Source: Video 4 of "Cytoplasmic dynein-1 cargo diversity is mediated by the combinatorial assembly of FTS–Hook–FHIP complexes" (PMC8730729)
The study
Dynein is a motor that carries cargo toward the minus ends of microtubules. Hook proteins (Hook1, Hook2 and Hook3 in humans) are adaptors for dynein and are part of complexes with FTS and FHIP proteins. The authors use proteomics, purified proteins and live imaging to ask which cargos the different complexes associate with.

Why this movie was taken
It is one of a set in which each Hook protein is imaged together with a Rab marker. Human U2OS cells were transiently transfected with GFP-Rab5B, used as an early endosome marker, and HaloTag-Hook1, labelled with the JF646 dye. Left panel: Rab5B (grey). Middle panel: Hook1 (grey). Right panel: merge, Rab5B green and Hook1 magenta. Live spinning-disk confocal, single plane, with triggered acquisition of the two channels; the methods give one image every 500 ms for 30 s, and the printed clock runs from 0.00 to 29.16 s. Scale bar 5 µm.

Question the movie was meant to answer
How do the position and movement of the Hook1 signal compare with those of the Rab5B signal over time?

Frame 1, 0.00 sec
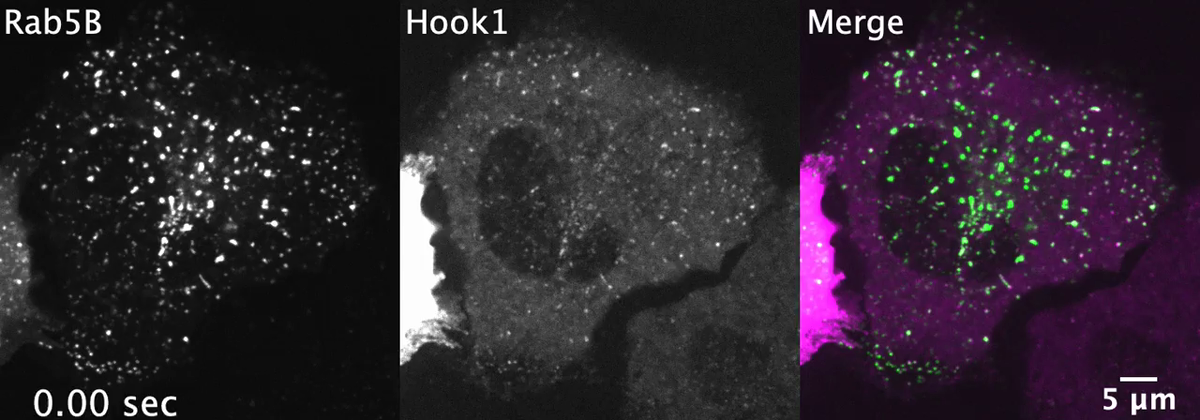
Early endosomes collect newly internalised cargo, and their membranes carry Rab5. Dynein hauls them along microtubules toward the minus ends, which in cultured cells like these mostly lie near the nucleus, while kinesins pull the other way. Dynein needs an adaptor to link it to dynactin and become processive. Hook1 is one such adaptor, and its FTS and FHIP partners are thought to select the membrane; FHIP1B has a predicted Rab5-binding face [PMC11996680]. The test here is whether Hook1 sits on Rab5B endosomes and travels with them.

At the start, the central cell holds many Rab5B endosomes, from faint dots to large bright bodies, gathered most densely beside the indented nucleus, probably near the centrosome. Most Hook1 appears to be cytosolic: a haze fills the cytoplasm and is weaker over the nucleus, with small puncta above it. This suggests a large unbound pool, perhaps enlarged by overexpression. Nearly all bright Hook1 puncta lie on Rab5B membranes. The reverse depends on place: about four in five large peripheral endosomes carry Hook1, but only about a third of the large juxtanuclear ones. Association therefore looks selective by position rather than by size, since dim Hook1 is easily missed on small endosomes. A 2 µm streak below the nucleus also has both, and could be a tubule or an endosome moving during the exposure. One frame cannot show co-transport. The neighbour with saturating Hook1 signal is uninformative.

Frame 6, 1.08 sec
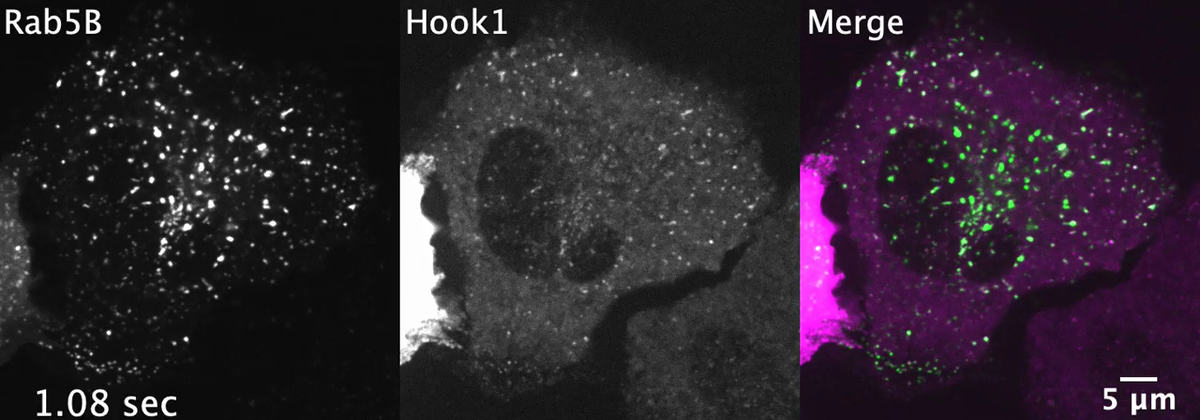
Only a minority of endosomes are being carried by motors over this second. Most of the large Rab5B bodies beside the nucleus barely move and remain poor in Hook1, so they are probably tethered, or their opposing motors are balanced. Near the upper edge on the side away from the saturated neighbour, by contrast, one elongated endosome positive for both proteins shifts inward by about 1 µm and closes up against a smaller double-positive endosome. Its Rab5B and Hook1 signals move together, which suggests that Hook1 rides on that membrane. The speed of about 1 µm/s and the inward direction would suit dynein, but microtubule polarity is not visible.

Below the nucleus, the double-positive streak stays almost in place for about half a second, with Hook1 brightest at its two ends, then shortens and fades. That persistence favours a tubule over motion blur. It may be retracting or leaving the focal plane. Over the nuclear area a few small Rab5B bodies also stretch, probably through motor pulling or movement during exposure.

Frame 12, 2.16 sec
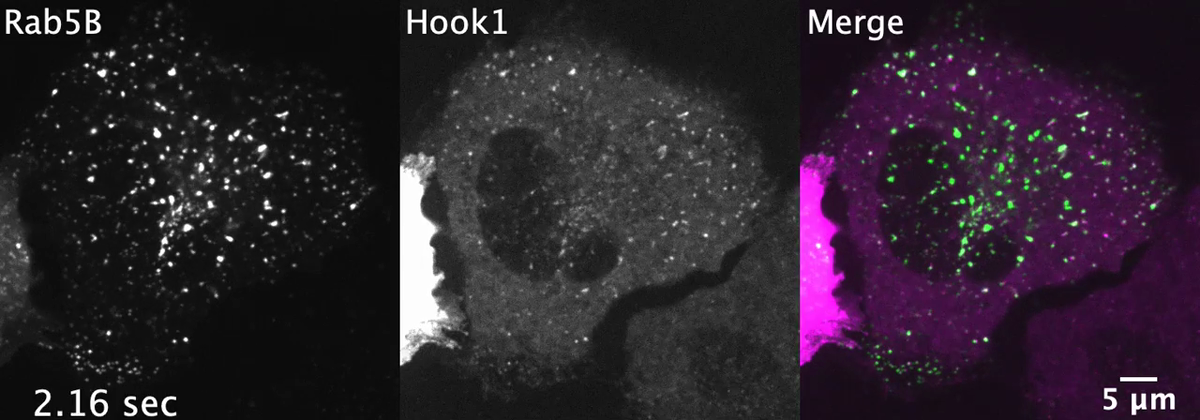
Short, intermittent runs now stand out against a mostly stationary endosome population. Over the nucleus, one stretched Rab5B endosome moves nearly 2 µm toward the juxtanuclear cluster, most of it in about one second, then stops beside a larger endosome. That speed and direction suit dynein, and the stop could be docking, but their contact alone does not show fusion. Hook1 travels with it: the spot is dim, but it stands clear of the weak background over the nucleus at every position, so few adaptors may be enough on a moving endosome.

The double-positive endosome near the upper edge shifts slightly farther inward, with its Rab5B and Hook1 signals still together, which strengthens the case that Hook1 stays on that membrane. Near the opposite upper margin, an elongated double-positive endosome moves about 1 µm, mostly along the edge, and closes up against its neighbour until the two look like one body, so not every run points toward the centre. Whether they fused or only touch cannot be told.

The streak below the nucleus has almost vanished, though retraction and loss of focus remain indistinguishable.

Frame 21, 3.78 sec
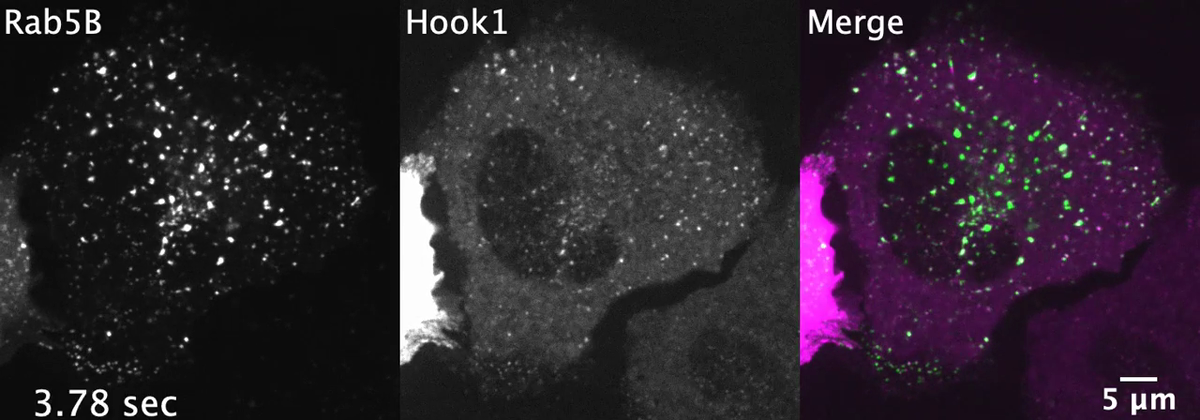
Most early endosomes remain parked: the large Rab5B bodies beside the nucleus hold their positions and stay poor in Hook1. Slow tethering or balanced motors therefore still explain them better than continuous hauling.

A fast inward run is starting just inside the upper margin. A compact endosome carrying both Rab5B and Hook1 waits at the margin until about 3.2 s, then becomes a thin streak pointing inward, with Hook1 slightly ahead of Rab5B. This is probably the same small endosome accelerating, caught at different positions because the two channels are exposed one after the other. A tubule with unequal marker distribution is also possible. Nearby, a large, bright endosome with strong Hook1 also begins to move inward, by about 0.6 µm since 2.7 s, so size alone does not keep an endosome parked or Hook1-poor. The elongated double-positive endosome on the other side becomes compact and then loosens into smaller spots.

Hook1 puncta become somewhat more numerous over the nucleus as its outline softens, so a small focus change is more likely than Hook1 recruitment. The streak below the nucleus vanished before this softening, so it gives no reason to prefer focus loss over retraction there.

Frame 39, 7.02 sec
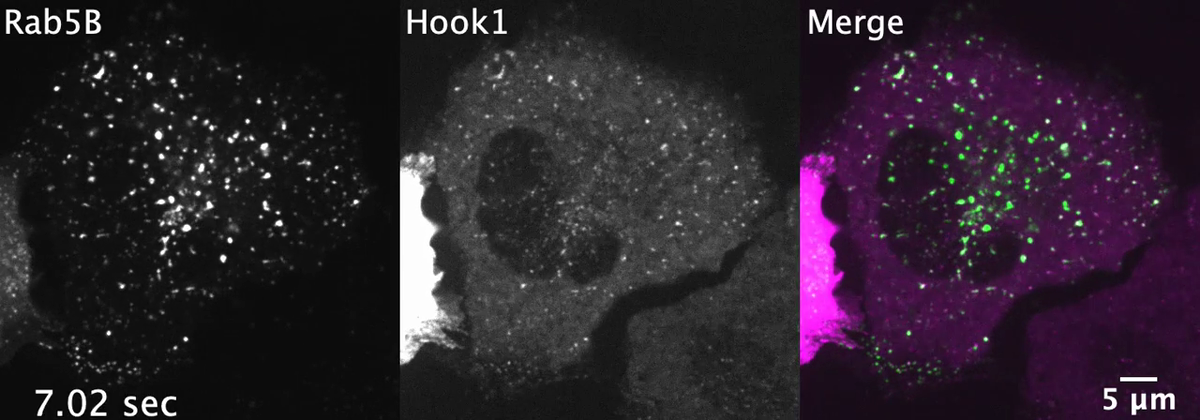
A Hook1-bearing early endosome near the upper margin, on the saturated neighbour's side, is being drawn out and bent. It stays about 1.5 µm long until about 5.4 s, then lengthens into an arc of about 2.2 µm by 7 s. Rab5B and Hook1 both follow the curve, so Hook1 appears spread along the membrane rather than confined to one tip. Motors probably pull on one part while another is held, although closely apposed endosomes could look similar. The extension runs largely along the margin, and no fission is visible.

The thin double-positive streak from 3.78 s proves to be a brief inward run of a small endosome. Rab5B and Hook1 both advance through 4.3 s, covering about 3.5 µm in 1.6 s, roughly 2 µm/s, which is plausible for dynein. Hook1 stays slightly ahead throughout, as sequential exposure would produce. The run ends by about 4.9 s beside another double-positive endosome that was already there. The large Hook1-bright endosome nearby also moves inward, by about 1.4 µm between 2.7 and 4.9 s, then pauses.

The large juxtanuclear endosomes remain parked and poor in Hook1. Nuclear Hook1 puncta stay as numerous as before, so their count does not simply follow the small changes in focus.

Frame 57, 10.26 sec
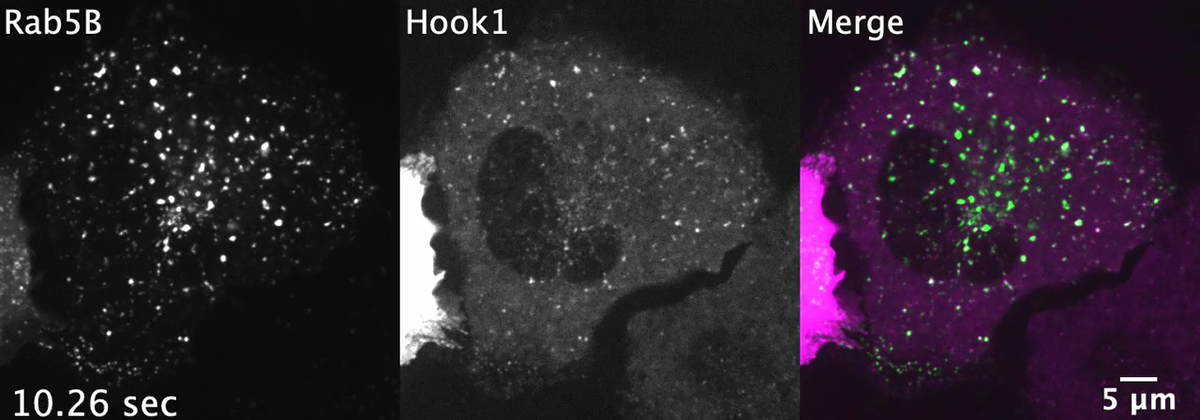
Hook1-positive endosomes now show runs, creeping and reversal side by side, so having Hook1 on the membrane does not fix how an endosome moves. At the edge of the smaller nuclear lobe, a double-positive endosome runs inward over the nucleus by about 2.5 µm from about 7.6 to 9.7 s, at over 1 µm/s, with Hook1 and Rab5B together. Along the lower edge of the larger lobe, a bright double-positive endosome creeps about 1.3 µm in 3.2 s, roughly 0.4 µm/s, while the nucleus stays in place, perhaps with opposing motors engaged. Another Hook1 spot, in the cleft between the lobes, stays almost still.

The large double-positive endosome near the upper margin reverses: having moved inward earlier, it travels about 1.5 µm outward between 7.6 and 10.3 s and keeps its Hook1. Both its signals dim by about half and then recover together, so it probably leaves and re-enters the focal plane, and its brightening is not new Hook1 recruitment. The outward course would suit a kinesin working on a membrane that still carries a dynein adaptor.

The bent endosome keeps its length of about 2.1 µm, so tension has not visibly relaxed. Large juxtanuclear endosomes remain parked and Hook1-poor.

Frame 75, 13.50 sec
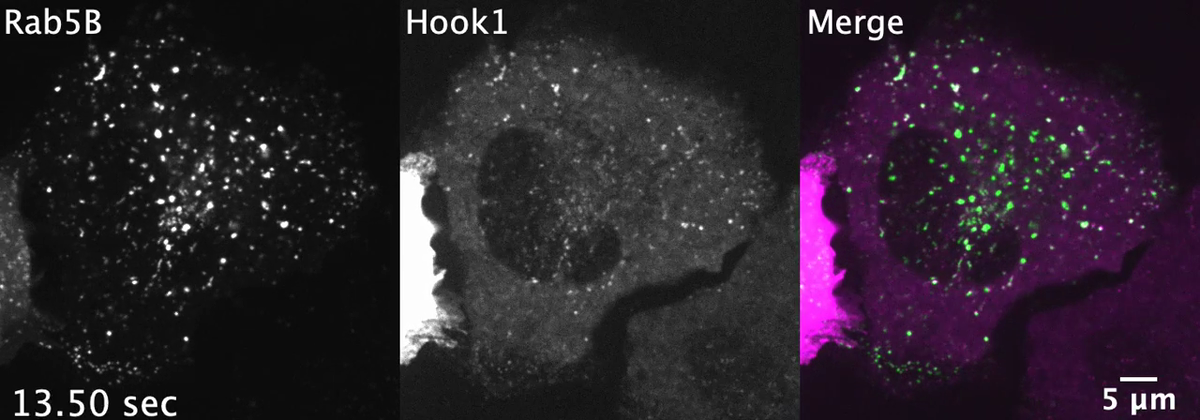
A probable dynein run now shows Hook1 on a moving early endosome: a small double-positive endosome in the cytoplasm below the nucleus leaves a larger neighbour and advances steadily toward the nucleus, covering about 3 µm between 10.8 and 13.5 s. Its speed of just over 1 µm/s is typical of motor transport, and its inward course suits dynein. In other cells, dynein drives nearly all long inward moves of Rab5 endosomes [PMC3167862]. Rab5B and Hook1 are both present at every step, with Hook1 slightly ahead, so this is co-transport rather than a match at the end. The two endosomes were already separate at 9.7 s and both carry Hook1, so nothing shows budding; one leaves and the other stays parked. A second double-positive endosome follows a converging inward path at about 0.8 µm/s.

Other Hook1-positive membranes behave differently. The endosome creeping along the lower nuclear edge has nearly stalled, and from about 12.4 s it resolves into two abutting bodies, both with Hook1. The spot in the cleft remains in place, suggesting tethering or balanced motors. Near the upper margin, the bent endosome lengthens again to about 2.6 µm, favouring repeated pulling, although tilting is still possible. The juxtanuclear endosomes stay largely parked and Hook1-poor.

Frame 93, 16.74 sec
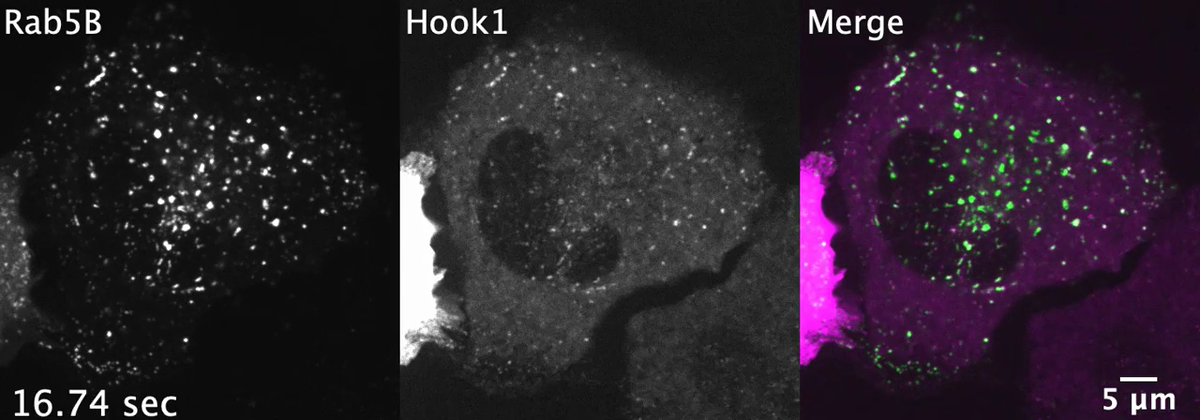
The Hook1- and Rab5B-positive membrane that had nearly stalled at the lower nuclear edge now starts moving in part: it stretches within half a second, then separates into two spots about 2 µm apart by 16.2 s. One stays put while the other moves along the edge at about 0.6 µm/s, as expected if motors pull on one of the pair. Both keep both signals. Because two abutting bodies were already visible before the stretch, two endosomes coming apart explains this better than fission of one.

Under the smaller nuclear lobe, short streaks carrying both Hook1 and Rab5B lie along the edge by 16.7 s, probably elongated endosomes aligned with microtubules that skirt the nucleus. The earlier inward runner keeps its speed of about 1 µm/s until about 15 s, then joins this row and becomes hard to distinguish from its neighbours. Hook1 puncta still line the cleft, largely in place.

Near the upper margin, the bent endosome straightens and lengthens to nearly 4 µm. Rab5B stays nearly continuous while Hook1 breaks into beads, so it may be one stretched membrane with Hook1 in patches, or a chain of touching endosomes. The large juxtanuclear endosomes remain parked and Hook1-poor.

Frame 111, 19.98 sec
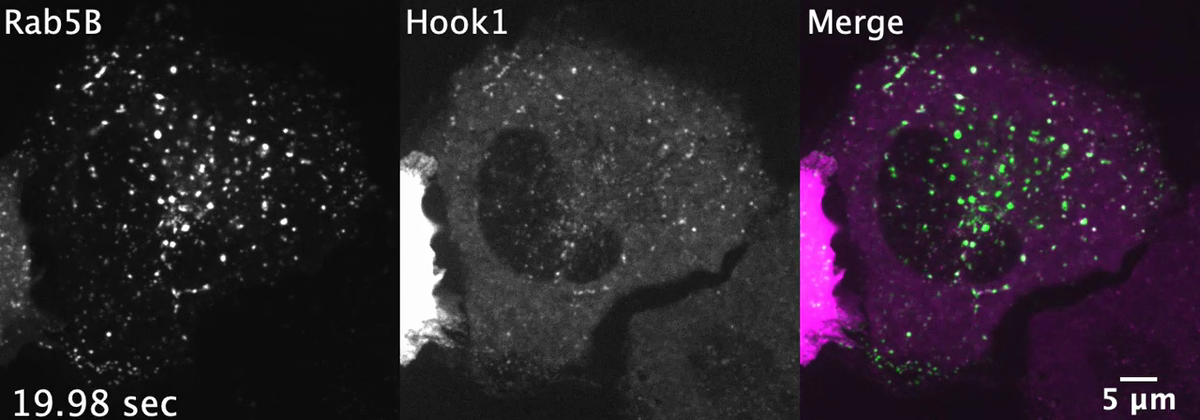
The long double-positive endosome near the upper margin comes apart. It reaches about 4.3 µm by 18.4 s, and at 18.9 s a gap opens in both the Rab5B and Hook1 signals, leaving two pieces that are about 3 µm apart by 20 s, the inner one moving away from the margin. Motor pulling can provide tension for fission, so this could be fission of a stretched endosome, but a chain of touching endosomes pulled apart would look the same.

The early endosomes under the smaller nuclear lobe now look like parts of a tubular membrane. The separate Rab5B streaks there link into a nearly continuous line along the nuclear edge, and by about 19.4 s a thin side branch reaches roughly 2-3 µm away from the nucleus. Motors pulling membrane along crossing microtubules would produce this, and the outward course would suit a kinesin, though a separate endosome passing by is also possible. Hook1 lies in beads along the edge and only weakly on the branch.

Above the larger lobe, a double-positive endosome runs about 2.3 µm from 17.3 to 18.4 s, fast at about 2 µm/s and across the cell rather than clearly inward, then pauses beside another. The Hook1 spot at the base of the cleft creeps about 1 µm, while those deeper in the cleft and the large Hook1-poor endosomes stay nearly in place.

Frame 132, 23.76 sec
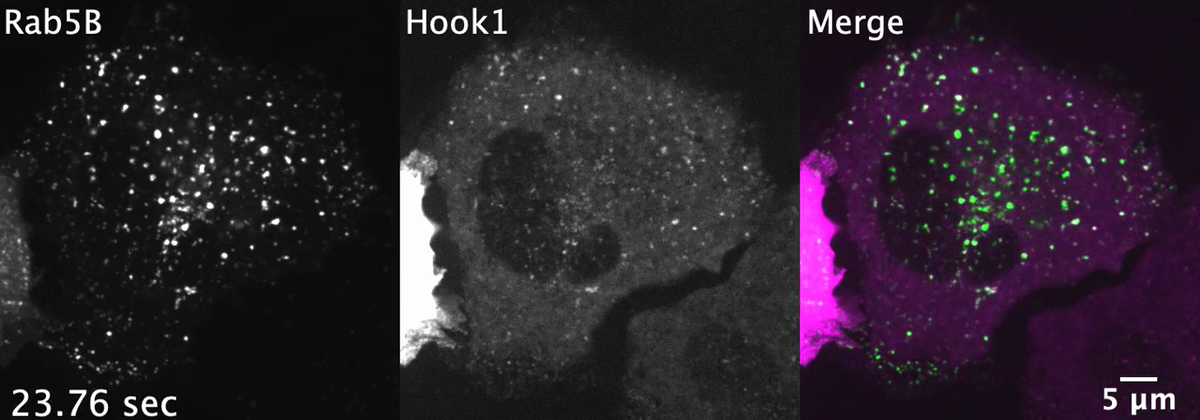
The Hook1-bearing membranes under the smaller nuclear lobe now draw together. Their bead row shortens from about 4.5 to 2 µm in under 4 s, with both ends moving inward, and ends as a tight cluster that is still Rab5B-positive. The linking Rab5B line gives way to separate bodies by about 21 s before they close up, which weakens my reading of one continuous tubule. Separate endosomes converging along shared microtubules fit better, although a recoiling tubule with thin, dim links remains possible. Close packing does not show fusion. The side branch likewise becomes separate beads, now carrying clear Hook1 as well as Rab5B, and they drift about 1 µm back toward the nucleus.

Near the upper margin, the piece that separated earlier runs inward at well over 1 µm/s by about 21-22 s, with Rab5B and Hook1 together. The piece left behind stretches to about 3 µm by 21 s, then shortens to about 2 µm. This is what motor pulling followed by release would produce, though it does not prove the two were one membrane.

At the cleft base, the Hook1 spot fades, but its Rab5B fades with it, so the endosome has probably left the focal plane rather than released Hook1. The large juxtanuclear endosomes remain parked and Hook1-poor.

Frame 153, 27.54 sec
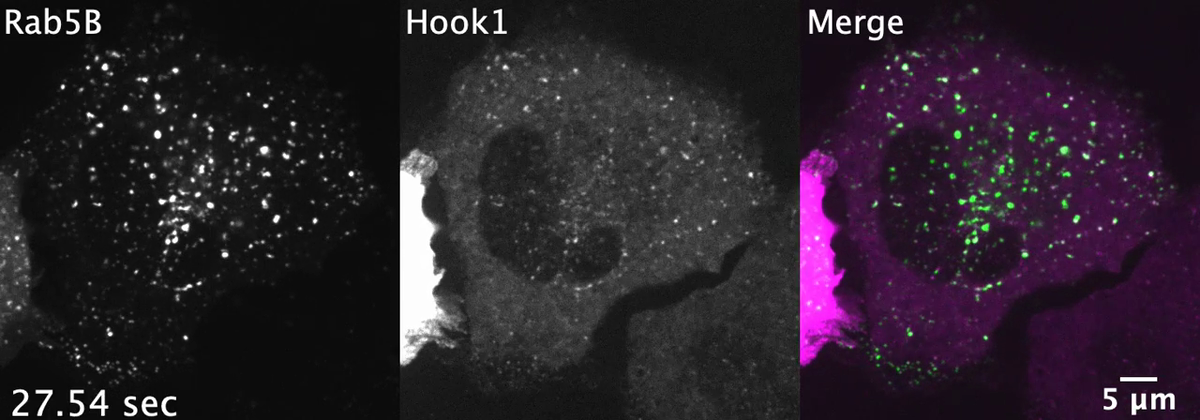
Endosomes under the smaller nuclear lobe are spreading out again, so their earlier convergence was not stable fusion. The tight Hook1 cluster lengthens along the nuclear edge from about 24.3 s, and by 27.5 s it is part of a bead row roughly 6 µm long, with separate Rab5B bodies at the same edge. This fits endosomes sliding back and forth on shared microtubules under opposing motors, although refocusing may have added the outermost beads.

Above the larger lobe, an endosome carrying both Hook1 and Rab5B runs about 4.5 µm toward the cell centre between 25.4 and 27.5 s, at about 2 µm/s, passing another double-positive endosome on the way. Hook1 leads Rab5B slightly at each step, as sequential exposure would produce, so this is one of the clearest co-transported endosomes, and its speed and course suit dynein.

At the lower nuclear edge, the endosome that stayed behind when its partner moved off remains still until about 26.5 s, then sets off across the nucleus with both signals, covering over 1 µm in the last second. A long pause is therefore not a permanent anchor, and Hook1 was present throughout it. The paired Hook1 spots in the cleft hold still, as do most large juxtanuclear endosomes.

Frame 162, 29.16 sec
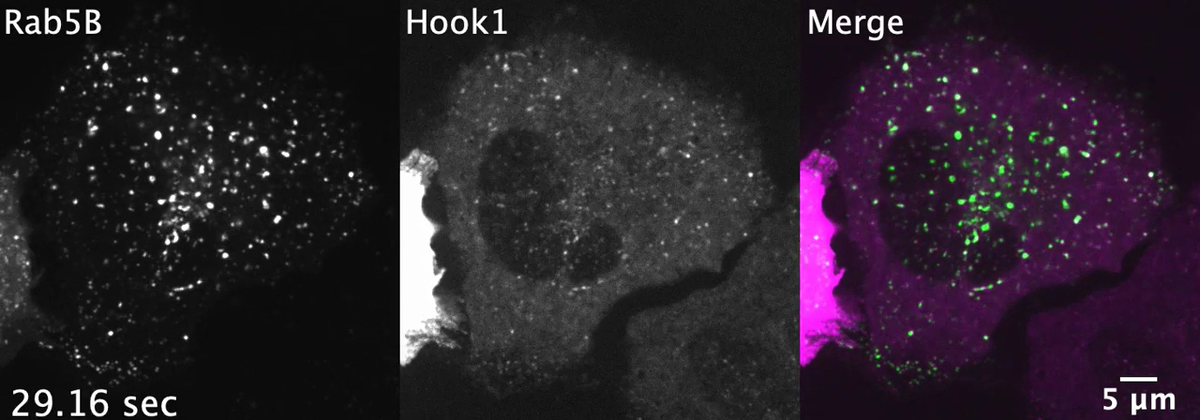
An early endosome crossing the nucleus gives a last clear case of co-transport. The Hook1- and Rab5B-positive endosome that had waited at the lower nuclear edge keeps running toward the cleft and the juxtanuclear cluster, reaching nearly 4 µm in 2.7 s, about 1.4 µm/s, with both signals together at every step. Its inward course suits dynein.

Rab5B- and Hook1-bearing membranes under the smaller nuclear lobe are again being drawn out along the nuclear edge. The Hook1 beads merge into a smooth streak about 2.5-3 µm long by 28.6 s, then look beaded again half a second later, while Rab5B ends as a nearly continuous line almost 4 µm long. This partly revives the tubule interpretation I had weakened: a thin membrane stretched and relaxed by motors would fit, but a file of small endosomes sliding on a shared microtubule and blurring together remains possible.

The cleft spots and most large juxtanuclear endosomes stay in place. Across the 29 s, Hook1 therefore sits on many Rab5B membranes, including most large peripheral ones, and moves with them when they run, but its presence does not guarantee transport. Co-movement alone cannot show that Hook1 recruits the dynein responsible.

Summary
Early endosomes are moved by dynein and kinesins along microtubules, and adaptors such as Hook1 can link dynein to selected membranes. Here most Hook1 stays as a cytoplasmic haze, but nearly all bright Hook1 puncta sit on Rab5B membranes. Large juxtanuclear endosomes remain mostly parked from 0 to 29.16 s and are often Hook1-poor, as expected if they are tethered or pulled equally both ways. Most large peripheral endosomes carry Hook1.

Double-positive endosomes move in short bouts, mostly at about 1-2 µm/s and often inward: from the upper margin at 3.8-4.9 s, below the nucleus at 10.8-13.5 s, above the larger lobe at 25.4-27.5 s and across the nucleus at 26.5-29.16 s. Others pause, creep or reverse. One near the upper margin stretches to over 4 µm and comes apart at 18.9 s, and its inner piece then runs inward. Under the smaller lobe, double-positive membranes line up by 19.98 s, draw together by 23.76 s and spread again by 29.16 s, probably under opposing motors.

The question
The movie answers this well for position and movement. About 86-90% of bright Hook1 puncta coincide with Rab5B, against about 20% when one channel is shifted, and about half of Rab5B spots carry detectable Hook1, against less than 10%. The overlap depends on place: over four in five large peripheral endosomes are Hook1-positive, but only about a third of large juxtanuclear ones. During runs the two signals follow the same paths. Hook1 lies ahead by about a quarter of a second's travel and not to the side, as expected if its channel is exposed second. The Hook3 companion movie shows a similar overlap and lead, while Hook2 shows no association with Rab5B. Directed runs of Hook1-positive endosomes are inward about twice as often as outward. In other cells, dynein drives nearly all long inward moves of Rab5 endosomes [PMC3167862], but this movie does not test the motor or show that Hook1 recruits it.

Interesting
1. Large juxtanuclear endosomes are often Hook1-poor although equally large peripheral ones carry it. Hook1 may leave on arrival or as endosomes mature; the dense juxtanuclear signal might also hide dim Hook1, and GFP-Rab5B overexpression might change the endosomes. The pattern is clear, its cause is not. Tag endogenous Hook1 and Rab5B, and follow Hook1 on single endosomes with maturation markers as they arrive.

2. Membranes under the smaller lobe align, converge and spread again (19.98, 23.76, 29.16 s), and the long upper endosome separates at 18.9 s. Each could be elastic tubular membrane or a file of touching endosomes. I am confident in the rearrangements, but not in the structure. Fast volumetric super-resolution imaging with labelled microtubules, plus bleaching part of a line to test membrane continuity, would help.

3. Hook1 stays on membranes that pause or reverse. A large upper endosome moves inward by 4.9 s and outward by 10.3 s with Hook1 still on it, and another waits over 10 s before running at 27 s. Hook1 presence is therefore not the switch. Dynein activation or an opposing kinesin may be: purified HOOK3, a relative, binds kinesin-3 KIF1C, which activates dynein [PMC11996680], but whether this applies to Hook1 is untested here. I am fairly confident in the behaviour, not in the mechanism. Simultaneous two-camera imaging with a dynactin marker, and acute inhibition of dynein or kinesin, would test it.

